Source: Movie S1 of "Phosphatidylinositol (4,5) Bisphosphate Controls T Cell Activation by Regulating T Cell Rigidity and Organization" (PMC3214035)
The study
The authors ask where and when the lipid PIP2 is made in primary mouse T cells activated by antigen presenting cells (APCs), and what changing its production does to the T cell.

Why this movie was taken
It is a representative example from the basic description of where the PIP2-generating PIP5K enzymes are found. A primary 5C.C7 TCR transgenic T cell, retrovirally transduced with GFP-tagged PIP5K α, meets a CH27 B cell lymphoma APC with 10 µM MCC agonist peptide, at 37°C. The caption describes DIC on top and, below, a top-down maximum projection of 3D GFP fluorescence (21 planes, 1 µm apart) in rainbow false colour, blue low to red high. The first and last frames supplied show only one greyscale, DIC-like view, so the fluorescence panel may be missing from this file. Time-lapse epifluorescence, one frame every 20 s, 40 frames (about 13 min if none are missing). No clock or scale bar is visible. No label says which cell is the T cell.

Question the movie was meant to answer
How does the T cell's shape change around contact with the APC, and where is PIP5K α-GFP over time?

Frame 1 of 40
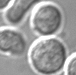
A CD4 T cell and an antigen presenting B cell are the two halves of this system. The 5C.C7 receptor recognises MCC peptide on the MHC class II of CH27 cells. From other work, binding stops the T cell's crawling within a minute or two and makes it spread actin-rich lamellae over the B cell, forming an immunological synapse. PIP5K α phosphorylates PI4P to PIP2, which is consumed by PLCγ and PI3K during signalling and also tethers cortical actin to the membrane through ERM proteins and other actin regulators. Where the kinase sits could therefore influence both signalling and cell stiffness.

At the start, the cells show no obvious synapse. The large, round, granular cell is probably a CH27 cell. The smaller round cell above it lies very close, but both keep their curvature, so neither is visibly spreading on the other. The cell to the left is polarised, with a smooth, organelle-poor front extending from a granular body toward the large cell. That suggests a crawling T cell with an actin-filled leading edge, and a clear gap still separates the two. The elongated neighbour may be another motile T cell. Only DIC-like contrast is visible, so PIP5K α-GFP cannot be located or used to confirm the T cell's identity.

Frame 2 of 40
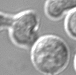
A probable T cell now seems to be probing an APC, the step at which its receptors could first sample peptide-MHC. The irregular cell pushes a short, organelle-poor lobe against the large, round, granular cell, with a deep notch beside it. Local actin polymerisation probably drives that lobe. Contact is still narrow and the granular cell keeps its curvature, so this looks like initial touching, not a spread synapse. The narrow extension behind the irregular cell could be its trailing uropod or a separate neighbour, because an edge seems to cross their junction.

The granular cell keeps its place and size, while the small round cell that touched it and the elongated cell move past it together by about one APC diameter, too far for T cell crawling in 20 s. Flow probably carried these loose cells past a settled APC, or some frames are missing; a re-centred view would have displaced the APC as well. The granular cell is therefore probably the one I described at the start, and the earlier polarised cell, which also approached from that side, is the likeliest source of the probing T cell, though its path into contact is not seen. PIP5K α-GFP remains unseen.

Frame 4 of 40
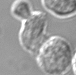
The probable T cell is turning its protrusive activity toward the APC and building a broader interface. In the first 20 s it stretches into a long column whose ruffled tip points past the granular cell into open space, so protrusion is not yet confined to the contact. The contact broadens in that same step: the cell's flank already lies along the granular cell for about half of the latter's diameter. By this frame the ruffled tip has largely withdrawn, and the cell meets the granular cell with a thin, organelle-poor margin along that front. Actin polymerisation is probably being redirected to the contact as receptor and integrin signalling begins, but ordinary ruffling during crawling could look similar this early. The granular cell's flank has become ragged beside the contact, perhaps where T cell lamella overlaps it or where its own membrane ruffles.

In other couples of 5C.C7 cells with CH27 cells, a wide, transient actin sheet reaches from the interface several micrometres into the T cell (PMC4523178). The clear margin here could be such a lamellum, but actin is not labelled. The knob behind the T cell has swung with the body and joins it through a narrow neck, which favours a uropod over a separate neighbour, though an attached small cell remains possible. Its persistence suggests that the T cell keeps its migratory polarity while engaging the APC. PIP5K α-GFP remains unseen.

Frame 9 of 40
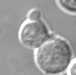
The T cell is settling onto the APC, replacing wide-ranging protrusion with a compact, stable couple. Over about 100 s its long body shortens and rounds, and its granular interior moves up behind the contact, where a clear, organelle-poor lamella first lay. The interface does not widen much, but it becomes a smooth front following the APC's curve. Small protrusions still come and go at its edges, so actin is probably still pushing there while actomyosin contraction draws the body in. The APC's ragged flank has also smoothed, which fits overlapping lamella or local ruffling having subsided.

The T cell's polarity is reorienting too: the rear knob swings rapidly around the back, then lies roughly opposite the contact, smaller and on a shorter neck. This strengthens the uropod reading, and suggests partial retraction, though a tethered small cell or bleb is not excluded. In other work, uropods concentrate ERM proteins and some PIP5K isoforms, but PIP5K α-GFP remains unseen here.

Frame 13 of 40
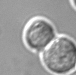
The T cell is giving up its migratory shape and remodelling into a round cell anchored on the APC. The rear knob loses its neck within about 20 s and becomes a smooth, organelle-poor cone, which shortens and rounds off over the next minute. Because it merges with the body, a tethered small cell is now unlikely. A uropod fits best, given how long it lasted, though a large bleb could also be reabsorbed.

Actomyosin contraction probably pulls the uropod in as its cortex is reorganised. In other work, TCR signalling transiently dephosphorylates ERM proteins through Rac1, loosening membrane-cortex links and relaxing polarity; local PIP2 loss could contribute, but neither is measured here.

At the front, the interface flattens into a nearly straight boundary, with the APC's edge yielding too, as adhesion would produce. A small clear lip persists at one edge of the contact, so some actin-driven protrusion probably continues there. PIP5K α-GFP remains unseen.

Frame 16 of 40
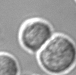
The T cell is consolidating its synapse: it now sits on the APC as a rounded cell with one broad, flat face, and the couple holds for this minute. The clear lip at one edge of the contact fills with denser cytoplasm within about 20 s, then remains as a tapered corner against the APC. The main cell body therefore reaches almost the full width of the interface, although the contact itself does not measurably widen and stays about 60% of the APC's diameter. Actin pushing at that margin, with integrin adhesion holding it down, probably keeps the corner spread against the cortical tension rounding the rest of the cell.

At the back, a small fold or notch where the uropod was absorbed fades into a smooth contour. No new uropod or outward lamella forms, so the loss of migratory shape looks sustained, as expected from a TCR stop signal, though signalling is not measured. Both cells shift together, probably by drift. PIP5K α-GFP remains unseen.

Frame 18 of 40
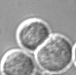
The synapse holds while a third cell joins the couple. The T cell stays rounded, with its flat face on the APC; the contact keeps its breadth, so spreading has probably given way to maintenance. Its tapered corner blunts within about 20 s, as cortical tension would cause if protrusion there eased. At the opposite edge, a small knob and fine folds become prominent over the APC's shoulder and then partly persist. Actin may still be pushing a T cell lamella there, but APC ruffling or a focus change could look similar.

The neighbouring cell closes most of the gap in the first 20 s, then reaches or slightly overlaps the T cell's flank. It is as granular as the APC but only about nine-tenths as wide, and not much wider than the T cell. It may be a smaller CH27 cell, though another T cell is not excluded. It shows no leading lamella, so passive drift seems likelier than crawling. The T cell extends nothing toward it and keeps its original interface, consistent with sustained polarity toward the first APC. PIP5K α-GFP remains unseen.

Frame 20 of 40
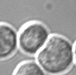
The T cell keeps its synapse, and the contact becomes slightly more deeply seated as the APC surface yields. The boundary is still nearly straight 20 s into the interval, then the T cell's face bulges into a shallow hollow in the APC, only a few per cent of the APC's diameter deep, whose membrane rises on either side. Synaptic actin pushing, with integrins holding the edges, could dent a softer B cell this way. However, another granular cell, of the neighbour's size and likewise of uncertain type, arrives against the T cell's far flank in the same 20 s, so passive squeezing or a focus change remains possible. The fine folds over the APC's shoulder merge into a smooth lip, leaving their origin unresolved.

The earlier neighbour slides off the T cell's flank and now lies flat against the APC, so it stays in the cluster while its touch with the T cell lapses. The T cell sends no visible lamella toward either cell, consistent with polarity held on the first APC. PIP5K α-GFP remains unseen.

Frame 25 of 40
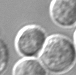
The T cell eases its grip at one edge of the APC contact: it stays coupled across the rest, but its shallow seating reverses and one corner loosens. The APC's hollow persists for about 40 s, then flattens by 60 s. Over the next 40 s, the T cell rounds further and its corner beside the lower neighbour draws back, opening a small wedge between it and the APC, whose shoulder regains its curve. Cortical tension may be winning over actin-driven spreading at that edge, although tilt or a push from the lower neighbour, which now meets the T cell's underside, could also contribute. The T cell also swings about 10° around the APC without changing its distance from it, as a bonded pair turning together would.

The newcomer, probably one cell, rolls around the T cell's back and separates by 60 s. It covers about one APC diameter in a single 20 s step, too fast for crawling and so probably carried by flow. Because the hollow flattens as it leaves, passive squeezing now looks likelier than sustained actin pushing. The T cell sends no lamella after it and grows no new uropod, so its polarity still appears held on the first APC. PIP5K α-GFP remains unseen.

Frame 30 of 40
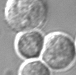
The T cell keeps its synapse and regains the edge it had just let go. The wedge beside the lower neighbour closes within 20 s as the T cell's corner fills back in, and it stays largely filled as the interface tilts by about 10° and bends slightly. Renewed actin pushing could refill the corner, but so could compression by the lower neighbour. The T cell is flattened against that neighbour too, so flatness alone does not identify a signalling contact. If the neighbour is another peptide-loaded CH27 cell, a second synapse is possible.

The tilt comes from the T cell swinging further around the APC at constant distance, in the same direction as before. Adhesion that locks the two cells into a pair, pivoted by flow or by their neighbours, would do this; the T cell sliding over the APC is not excluded. A large, rough-surfaced, granular cell, probably another CH27, sweeps around the T cell's back within about 60 s, probably carried by flow. It then lingers against the top of the T cell, flattening or overlapping it, perhaps through weak adhesion. The T cell extends no clear lamella toward it and forms no uropod, consistent with maintained arrest. PIP5K α-GFP remains unseen.

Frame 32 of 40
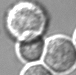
The T cell keeps its synapse on the first APC while the visiting cell, probably another CH27, stays with it and shifts over its upper flank. In the first 20 s the visitor's rim presses against or slightly overlaps the T cell; in the next 20 s it covers much more of it. The visitor's edge contrast also changes markedly, so it probably lies at a different height. This favours overlap over the flattening I had left open, and the T cell's apparent shortening need not be contraction.

Flow or settling could move the visitor this way, with weak integrin adhesion holding it there. If it carries MCC peptide, a competing TCR contact is possible, and oblique folds in the overlap could belong to either cell.

The original interface loses its slight bend and becomes nearly straight, without visible narrowing, and the junction with the lower neighbour stays closed. Adhesion therefore seems to withstand the jostling. PIP5K α-GFP remains unseen.

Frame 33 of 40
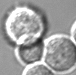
The T cell keeps its synapse on the first APC while the visiting cell, probably another CH27, settles further over it. In 20 s the visitor's rim advances toward the T cell's centre by a small fraction of a cell diameter, hiding more of the T cell, whose free flank keeps its curve. Continued overlap explains this better than contraction, though slight compression is possible. The folded strip at the overlap moves along with the visitor, so it now looks more like the visitor's own margin than T cell lamella, unless the T cell's upper edge is being pushed down with it.

The lower neighbour shifts slightly toward the APC, and the T cell's underside moulds into a shallow hollow around it. That fits a soft, rounded cell yielding passively, since no protrusion appears there. The original interface stays closed and nearly straight, so integrin adhesion is probably still holding it. PIP5K α-GFP remains unseen.

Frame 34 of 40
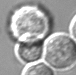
The T cell holds its synapse on the first APC while the visiting cell, probably another CH27, shifts across its upper flank toward the APC. The visitor moves sideways by about a seventh of its own width in 20 s without covering more of the T cell, and slightly more of the T cell's free flank emerges. The advance I described as settling has therefore paused or become a sideways roll or slide, so any adhesion between them is loose enough to allow movement. The folded strip again moves with the visitor but lags behind its body, which fits the visitor's own margin deforming against the T cell, though a dragged T cell edge remains possible.

The APC's angular shoulder beside the synapse rounds off, probably as local membrane tension relaxes or its tilt changes. The original contact stays closed without clear narrowing, and the T cell forms no new lamella or uropod, consistent with continued arrest. PIP5K α-GFP remains unseen.

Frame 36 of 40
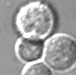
The T cell keeps its grip on the first APC while the visiting cell, probably another CH27, shifts partly off it and then pauses. In the first 20 s the visitor moves toward the APC side and away from the T cell's centre, uncovering more of the T cell's upper body and free flank; in the next 20 s it barely moves. This start-stop motion fits a loosely held cell nudged by flow more than steady crawling. The T cell regains apparent length without changing its basic curve, which supports overlap rather than contraction as the reason it looked shorter.

The folded strip travels with the visitor, strengthening its reading as the visitor's own margin. Fine lines appear outside the visitor–T cell junction, possibly small ruffles or membrane strands stretched by weak adhesion, but they are barely resolved.

Another passing cell leaves the APC's far side. The original synapse stays closed and about as broad despite these movements, so its adhesion is probably firmer than these incidental contacts. The T cell forms no clear lamella or uropod, and PIP5K α-GFP remains unseen.

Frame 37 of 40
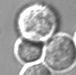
The T cell keeps its synapse on the first APC while the visiting cell, probably another CH27, moves into the groove between them. In 20 s the visitor travels mainly toward the APC and its rim reaches or overlaps the APC's shoulder, obscuring the top end of the synapse. It also advances slightly over the T cell, so it is shifting between partners rather than leaving. Flow, settling or weak adhesion could each carry it there.

The visitor's granules change arrangement and its folded lower margin becomes smoother, consistent with rolling and a soft cortex relaxing. The fine lines beside its junction with the T cell disappear, so any strands or ruffles there were short-lived.

The visible synapse stays closed, the T cell's free flank remains smoothly rounded, and no lamella or uropod appears, consistent with continued arrest. Another cell reaches the APC's far side. PIP5K α-GFP remains unseen.

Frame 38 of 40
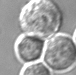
The T cell keeps its synapse on the first APC as the visiting cell, probably another CH27, comes off most of its upper body and, in this frame, lies beside it. Within 20 s the visitor's centre moves away from the T cell, uncovering much of the T cell's upper flank, while its outline broadens and its edge contrast falls by about a third. The APC's own edge keeps its contrast, so the visitor itself has changed height, probably dropping toward the level of the couple and turning overlap into side-by-side contact. Its rearranged granules suggest that it also rolled. The T cell's regained length again argues against contraction.

The newly exposed top end of the synapse is closed and nearly straight, so the interface I called obscured had not peeled open. The T cell now looks faceted, with flat faces toward the APC, the visitor and the lower neighbour. Soft cells packed together would do this passively, though the visitor, if peptide-loaded, could offer another TCR contact. No clear lamella or uropod appears, consistent with continued arrest. PIP5K α-GFP remains unseen.

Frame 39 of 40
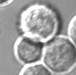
The T cell keeps its synapse on the first APC while the visiting cell, probably another CH27, lifts or rolls back over the top of the pair. In 20 s the visitor's outline shrinks and rounds, its edge contrast strengthens sharply, and its granules rearrange, so it probably lies at a different height again. Such quick reversals suggest rolling or flow against weak adhesion, not a stable second synapse.

The visitor's rim again hides the top end of the synapse and bites into the T cell's upper face, replacing the flat facet. A pale lobe bulges from the visitor's underside toward the T cell; it could be a visitor fold or bleb, or T cell lamella seen through the overlap.

The visible synapse stays closed and nearly straight, so its shorter visible length need not mean detachment. The free flank stays round, without a clear uropod, consistent with continued arrest. PIP5K α-GFP remains unseen.

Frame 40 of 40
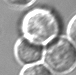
The T cell ends the movie rounded and still holding its synapse on the first APC, while the visitor, probably another CH27, wedges deeper into the groove above them. In 20 s the visitor moves toward the couple, and its lower side becomes angular, with a straight edge along the APC's shoulder and another face across the T cell. Soft cells pressed together would do this passively, though weak adhesion may help. The visitor's rough outer margin smooths, and granular cytoplasm now fills the pale lobe continuously with its body, so the lobe was probably the visitor's own fold or bleb, not T cell lamella.

The visible synapse stays closed, and the T cell's free flank stays smooth, without a uropod. Overall, the T cell went from probing and ruffling to uropod loss and a lasting, rounded couple, consistent with TCR-driven arrest. PIP5K α-GFP was never visible, so these frames cannot link its location to any of those steps.

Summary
A CD4 T cell crawls until its receptor finds agonist peptide-MHC, then stops and holds the APC; PIP2 could tune this through PLCγ signalling and cortex-membrane attachment. The T cell is identified here only by size and behaviour. Between frames 1 and 2 the APC stays put while loose cells move about one APC diameter, so flow is strong or frames are missing, and times are nominal. A polarised, probable T cell first probed a larger granular cell, probably a CH27 (20 s), then lay along about half its diameter while ruffling past it (40–60 s). It withdrew that ruffled tip, shortened and rounded against the APC (by 160 s). Its rear knob, probably a uropod, was absorbed by about 240 s as the interface flattened, and cytoplasm filled the contact by 300 s without widening it. The APC's surface briefly and shallowly hollowed (380 s) and recovered. One contact edge peeled back by 480 s, then refilled by 500 s. From 300 s to about 700 s the T cell swung some 30° around the APC at constant distance, as a bonded pair turning together would. A visiting cell arrived by about 540 s and from about 600 s moved repeatedly over the couple, yet the visible interface stayed closed to the end (780 s). The sequence fits actin-driven spreading, contraction and TCR-induced arrest, none of which was measured.

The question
The movie answers it partly. The shape half is fairly clear: the T cell goes from irregular, protrusive and knob-bearing (frames 2–4) to compact (frame 9), loses the uropod-like rear (frames 9–13), and becomes a rounded cell with a broad, flat contact (frames 13–16). That contact spans about 60% of the APC's diameter from about frame 9, fluctuates at one edge (frames 23–26) and lasts to frame 40, although the visitor hides part of it in several late frames. The PIP5K α half is not answered at all. No GFP signal appears in any frame, so I cannot say whether the enzyme was at the interface, the uropod or around the whole membrane, or confirm which cell expresses it.

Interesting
1. The T cell lost its probable uropod only after the contact had broadened and the body had shortened (frames 9–13). In couples of these same cell types, uropods and elongated T cells are found almost exclusively in the first two minutes (PMC4523178). Here the neck went about 160 s after first touch, and TCR signalling through Rac, which lowers ERM phosphorylation (PMC2928276), could be the cause. In the study's PIP5K β movie, a tapered rear likewise lasted about 100 s after coupling and was gone by about 140 s. Dismantling the rear is probably a later step of arrest than contact. Confidence is moderate. Imaging labelled ezrin and a calcium dye together, with null-peptide and PIP5K-perturbed controls, would test the order.

2. One synapse edge peeled back over about 40 s and refilled within 20 s (frames 23–26), while the rest of the contact kept its breadth. The margin may be maintained by recurrent actin pushing against cortical tension. Confidence is low, because neighbours and tilt could do this. F-actin imaging of isolated couples, with Arp2/3 or myosin inhibition, would separate these causes.

3. The T cell also flattened against the lower neighbour (frames 26–40), while the visitor repeatedly shifted. The lower contact could be a second synapse or passive packing; I slightly favour packing, and the neighbour is smaller than the APC, so it may not even be a CH27 cell. Confidence is low. Mixing peptide-loaded and unloaded APCs carrying different dyes, and imaging TCR clustering or PIP5K α-GFP at each face, would distinguish them.

